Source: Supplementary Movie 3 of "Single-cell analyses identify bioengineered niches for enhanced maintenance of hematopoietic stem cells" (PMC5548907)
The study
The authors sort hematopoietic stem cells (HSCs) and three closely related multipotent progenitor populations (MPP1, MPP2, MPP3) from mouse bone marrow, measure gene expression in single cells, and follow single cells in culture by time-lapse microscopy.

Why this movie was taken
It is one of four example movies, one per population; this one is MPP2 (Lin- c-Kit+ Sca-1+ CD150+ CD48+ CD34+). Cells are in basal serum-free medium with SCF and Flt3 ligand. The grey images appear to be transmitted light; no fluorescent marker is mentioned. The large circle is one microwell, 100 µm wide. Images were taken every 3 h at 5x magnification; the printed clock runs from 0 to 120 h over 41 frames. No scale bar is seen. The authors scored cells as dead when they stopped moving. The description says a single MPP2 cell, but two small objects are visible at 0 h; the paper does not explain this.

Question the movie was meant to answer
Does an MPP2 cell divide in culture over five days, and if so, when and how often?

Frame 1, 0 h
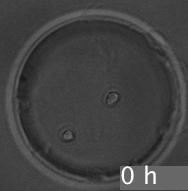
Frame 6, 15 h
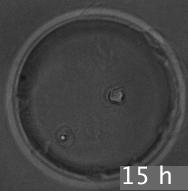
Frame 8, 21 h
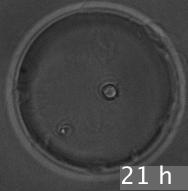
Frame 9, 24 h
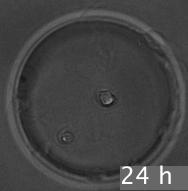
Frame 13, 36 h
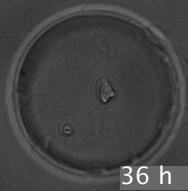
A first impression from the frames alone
Cells of successive generations keep returning to the same two floor sites, so the crawling may not be random. Seen, measured by eye against the remnant: the founder's starting area holds a cell in nearly every shown frame from 0 to 120 h. The first daughters leave it around 45-48 h and again at 75 h, and are back by 51 h and 78 h. At 75 h one second-generation cell occupies the lower site. Both cells are at the central site at 78 h. At 81 h, after division, a descendant is at the lower site again, and a cell remains within a few micrometres of it through the third division and at 120 h. Inference: an adhesive or topographic spot on the gel, or matrix and membrane left by earlier cells, may retain or guide them. The notes called this undirected crawling, and an unguided walk need not revisit the same places so closely. Only two or three returns are available, so chance remains possible.

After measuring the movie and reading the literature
Blood progenitor family holds one floor spot
In one microwell, a mouse blood progenitor and its descendants kept a cell within about 6 µm of the founder's starting place in 36 of 41 images over five days, tighter than free crawling predicts, but the claimed second 'return' site rests on one close revisit and the cause is untested.

The experiments that would reveal a cause (bare floor, matrix stain, reseeding, replicate wells) cannot be done with these files. What can be tested is whether this one MPP2 clone stays more local than free crawling allows.

It does. After correcting stage jumps, I located every cell in the interior of the well. A cell lies within about 6 µm of the founder's start in 36 of 41 frames, including 25 of 28 after the first division. Simulated branching walks with the measured steps give a median of 8 frames; forcing the first sisters to stay in contact gives 9; none of 2,000 in either version reaches 36. The founder and the first pair are also more compact than shuffled walks.

Several results pull the other way. The founder's spread grows again after 12 h. An anti-persistent walker is not excluded by its overall spread (p 0.064). The 6 µm radius was picked after looking, and shape jitter inflates simulated steps. The MPP3 founder passes the same compactness test, although its clone later fills the well.

'Keep returning' is too strong. There are two departures, at 45-48 h and 75 h, each only 8-13 µm from the central site for the nearer cell. The lower site has one exact revisit: occupied at 75 h, empty at 78 h, occupied again at 81 h about 1 µm away measured from the dead remnant. The 45-48 h visits stop about 6 µm short. After that a cell is there in 14 of 14 frames, best read as one descendant that lodged, divided by 114 h and left a daughter. The chance of the coincidence is 1.5%, or 6.2% if cells tend to go down, as 23 of 29 excursion positions do.

So place-holding at the centre is likely in this well; a second attracting site is unproven. Weak tethering of slow cells is simplest. Faint fixed floor marks exist from the first frame and in Fig. 2a, but the lower site is of ordinary texture and the strongest mark examined stayed empty until 111 h. A deposited trail, shown for epithelial cells (PMC8257581), is possible but unseen. Sister contact may shape the excursions but does not explain the retention.

No other movie shows two interior sites (0 of 3); HSC and MPP1 cells hug the lower edge. The paper plots division, not position. What remains new is one unreported example of a known behaviour.

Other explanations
1) Sister contact and pair swinging, no site: sisters 12.7-24.3 px apart from 39 to 78 h and the axis turns from horizontal to near vertical at 45, 48 and 75 h. Against: a pivot about the inner cell misses by 10.3 and 12.7 px; contact added to a free walk does not reproduce the central retention (0 of 2,000); it cannot explain the lone founder. Probably contributes to excursions; as sole cause 0.1.
2) Chance or anti-persistent crawling plus residence: good for the lower site (P 0.015 to 0.062, post hoc); poor for the centre, except the anti-persistent founder model (rg p=0.064). 0.2.
3) Pre-existing floor spot (within place-holding, 0.17): fixed marks exist from frame 1 and in Fig. 2a. Against: lower site texture only at the 57-58th percentile, 45-48 h stop 39-43rd, a later stop 0.7th; the strong mark near (107,55) had no cell until 111 h. With cells mostly away, the central patch showed nothing clear (rms 0.9-1.0 vs 0.85 control).
4) Deposited trail (within place-holding, 0.13): the lower region was approached at 45-48 h before use at 75 and 81 h. Against: founder confined from the first hours; no deposit visible or stained.
5) Tilt or flow, 0.05: excursions go down (23 of 29) and HSC/MPP1 cells keep low. Against: cells return upwards twice.
6) Stage drift: excluded, since remnant-fixed coordinates give the same result.

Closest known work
PMC8257581 (opened, passages), nearest: isolated MDCK cells leave long-lived fibronectin/laminin footprints and move as self-attracting walkers. Same: confined, path-reusing motion. Differs: epithelial cells on fibronectin patterns, 131 tracks, conditioned-substrate test and staining.
PMC9519589 (opened, passages): human megakaryocytic-erythroid progenitors; erythroid-committed cells stay relatively stationary in tight colonies of relatives. Same: low-motility kin stay local. Differs: human cells in collagen-based semisolid medium; no site analysis in the passages read.
PMC4649139 (opened, passages): transplanted HSCs stop moving in marrow, integrin-dependent; in vivo with niche cells.
PMC10431708 (not opened, abstract): fibroblast tracks guide cancer cells.
PMC5548907 (source, opened).
Left as new: one example of a mouse MPP2 clone holding its founder's place in a basal hydrogel microwell across three divisions.

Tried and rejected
Raw coordinates (stage jumps). First registration had a degenerate x search, redone. Early segmentations caught the rim, replaced and checked by eye. Rigid pivot: misses by 10-13 px. My earlier view that sister contact largely explains the returns: dropped after the contact model failed. Floor-mark test: not specific to the lower site. Single-visit rotation null (2.3%) replaced by a three-visit test (1.5%, or 6.2% given downward bias). Visited-area fractions include static rim structures; qualitative only. HSC founder track too short. The remnant fit failed at 120 h.

